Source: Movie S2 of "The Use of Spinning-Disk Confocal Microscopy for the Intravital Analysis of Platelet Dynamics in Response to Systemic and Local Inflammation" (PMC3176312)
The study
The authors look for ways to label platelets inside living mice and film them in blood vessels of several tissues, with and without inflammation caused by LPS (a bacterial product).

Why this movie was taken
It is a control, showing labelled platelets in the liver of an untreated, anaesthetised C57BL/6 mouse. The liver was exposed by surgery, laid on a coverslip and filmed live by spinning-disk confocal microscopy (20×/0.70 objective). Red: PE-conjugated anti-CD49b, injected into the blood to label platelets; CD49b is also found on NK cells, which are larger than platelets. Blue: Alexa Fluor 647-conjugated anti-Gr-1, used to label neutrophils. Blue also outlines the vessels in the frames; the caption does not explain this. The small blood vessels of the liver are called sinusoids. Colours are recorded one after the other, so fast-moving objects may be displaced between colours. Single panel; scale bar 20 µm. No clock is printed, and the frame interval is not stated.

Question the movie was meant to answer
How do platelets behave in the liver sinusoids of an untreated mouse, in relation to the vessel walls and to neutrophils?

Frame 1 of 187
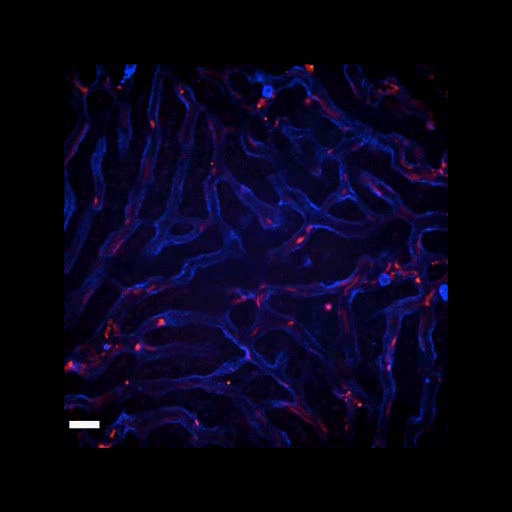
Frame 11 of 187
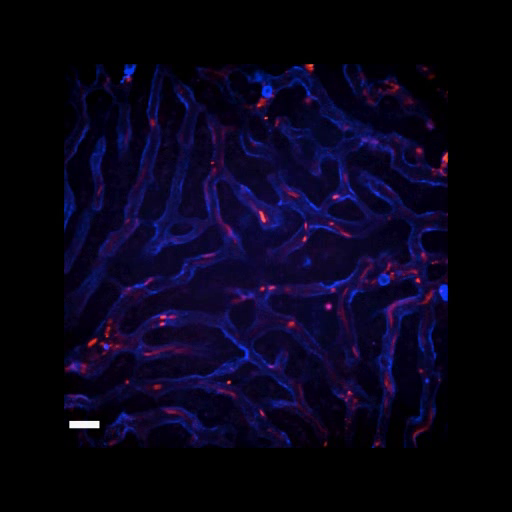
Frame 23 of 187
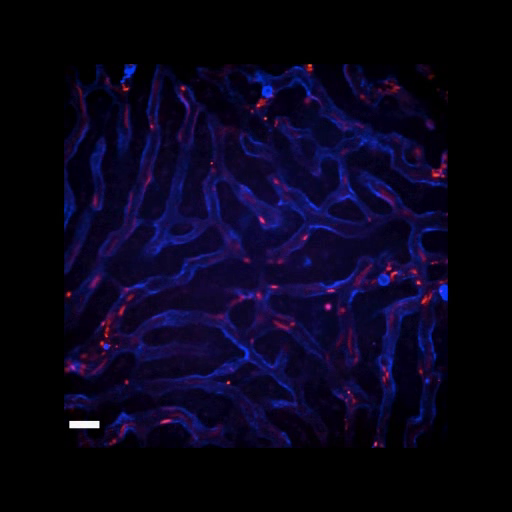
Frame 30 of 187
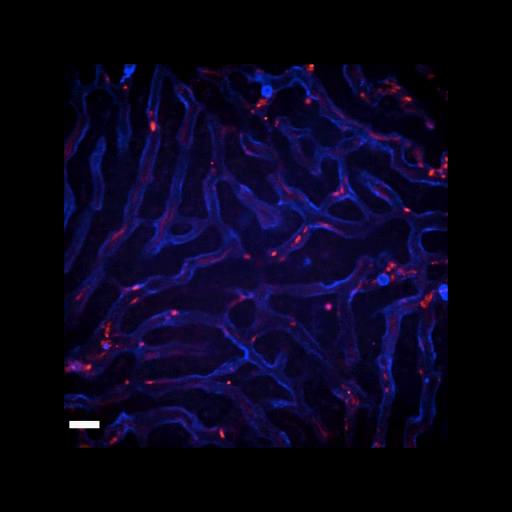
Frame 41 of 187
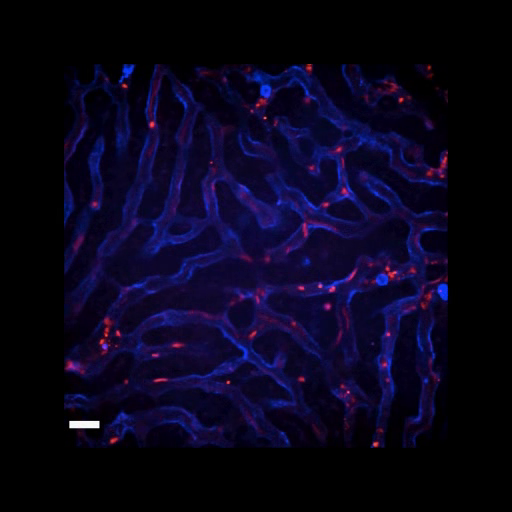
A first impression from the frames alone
Lasting CD49b clusters also occur without a strongly Gr-1-positive cell. Seen: the lower-right cluster is present in early frames (1-37) with no bright round Gr-1 cell beside it, and CD49b material recurs at the upper-right edge without an evident one. These sites resemble the clusters next to probable neutrophils, so a bright Gr-1 cell is not needed for retention. Known: Kupffer cells are unlabelled here, occupy sinusoids, can bind platelets and take up antibody-coated material. Inference: an unseen resident cell may organise the clusters, and neutrophils may be held by the same cell instead of being the cause of platelet retention. Cells outside the focal plane or beyond the edge remain possible.

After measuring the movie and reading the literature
Lasting platelet-label clusters often lack a neutrophil
In one untreated mouse liver, 14 of 18 spots where red platelet label stayed put had no bright neutrophil within 15 micrometres in the filmed plane, which agrees with the paper's own count of more platelets on resident macrophages than on neutrophils, though the macrophages were not labelled in this film.

What could not be tested comes first. Kupffer cells, the liver's resident macrophages, are unlabelled in this film and there is no z-stack. No cluster, 0 of 18, can be shown to sit on one, and nothing shows that the same cell holds neutrophils.

What is seen: the file holds 31 distinct images. Red CD49b label persists at 18 sites, of which 14 lie more than 15 um from any bright Gr-1 cell in the plane. At the lower right, a red point is present throughout, while nearby blue starts far below a neutrophil's level and a blue object appears only at images 19-20. At the upper right, a granular patch lasts all 31 images with low blue; a second site, at the edge, could belong to a cell outside the field. So a bright Gr-1 cell is not needed. Against a neutrophil-free account, 3 of 18 sites lie within 5 um of one, more than chance (P = 0.003), and the paper finds about 1.2 platelets per neutrophil in controls (Fig 3D).

The source paper made the decisive measurement in other mice. With YFP platelets, about 40 per untreated field adhere for at least 30 s (Fig 3C); about 30 are on Kupffer cells, 5 on neutrophils and 9 on the wall (Fig 4C). After LPS, Kupffer-cell depletion removes most aggregates, neutrophil depletion fewer (Fig S5). The first reader's main inference is therefore the paper's own result, though its text says particles in S2 almost never stay.

One smaller question remains. Seven of 18 sites keep a fixed pattern beyond this film's own null; the lower-right cluster does not. In the platelet-depleted film S4, passing platelets are nearly gone (0.2 transient peaks per image against 65.8), yet 12 lasting red sites remain besides the NK cell. Some lasting label might be antibody or debris; clearance of antibody complexes by Kupffer and endothelial cells is known. The support is weak. S4 plain vessel is static too, and 4 of 13 sites do not exceed it; few red spots remain in Fig 1C; the depleting serum may create the residue; autofluorescence is untested; and YFP platelets do adhere in controls.

Verdict: the observation is confirmed in one film. Kupffer-cell retention is likely but inferred here and already in the paper; the neutrophil-holding idea is unsupported.

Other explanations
1. Neutrophil out of plane or beyond the edge (about 15% as a general cause): against - blue stays low in 31 of 31 images at the granular patch. For - not excluded at the edge site (375,105), and no z-stack exists.
2. A dim Gr-1 cell, or a cell taking up Gr-1 antibody, at the lower right (about 20%, that site only): for - blue rises there. Against - the red point is present 18 images earlier.
3. Sinusoid wall (about 20%): Fig 4C has about 9 wall-bound platelets in controls. S2 cannot separate it from Kupffer cells.
4. Fixed antibody or platelet debris in place of intact platelets (about 30% for a substantial share of the 18 sites): for - 7 of 18 fixed patterns; 12 lasting sites besides the NK cell in S4, where passing platelets are nearly gone (0.2 transient peaks per image against 65.8 in S2). Against - 11 of 18 are not fixed beyond null; the S4 vessel null is itself high (median 0.75, 95th percentile 0.89) and 4 of 13 sites do not exceed it, so the high S4 correlations are weak evidence; Fig 3C shows real YFP platelets adherent in controls; Fig 1Ci and Cii show few red spots left after depletion.
5. Autofluorescent grains (about 10%): some S4 sites are also blue (188-225); S2 has no green channel to test.
6. NK cell (<5%): NK cells are a dim round ring.
7. Display artefact: repeats and drift removed, saturation below 0.04%, platelets move at the same time.

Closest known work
Nearest is the source, PMC3176312 (opened): same - platelets in untreated liver are held more on Kupffer cells than on neutrophils; differs - shown with YFP platelets and F4/80 in other mice, not at the S2 sites. Left as new: only that 14 of 18 sites in this film fit it, and the unproven residue point. PMC7527534 (opened at passages): Kupffer cells trap aged platelets and collect platelets in infection; differs - review, no untreated anti-CD49b film. PMC8795706 (opened at passages): Kupffer cells and sinusoidal endothelium clear antibody complexes; differs - no platelets. PMC8564511 (one methods passage and abstract opening): CLEC4F in destruction of desialylated platelets. PMC10551749 (not opened, abstract opening only): Kupffer clearance of desialylated platelets. PMC4972575 was a lead from memory and is not in the open collection, so untested.

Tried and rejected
Comparing S4 correlations (0.77-0.96) with the S2 null: withdrawn, since S4 plain vessel is itself static (95th percentile 0.89). S4 'about 8 transient peaks per image': replaced, since against a 7-image running median it is 0.2, so the earlier figure was fading label. The top site beside a neutrophil, called frozen earlier, is only at the S2 95th percentile (0.75). Fading as a separator of fixed from renewed label: too mixed (median 0.91, range 0.42-3.79). S9 lasting-green search: 21 hits, several on the scale bar or autofluorescent, no conclusion. S4 Gr-1 detection first missed a visible cell; a lower threshold found it. S1 and S5 distances depend on the blue threshold. No time scale: typical exposures of 150+300 ms imply at least about 14 s, so 'lasting' here may fall short of the paper's 30 s rule.

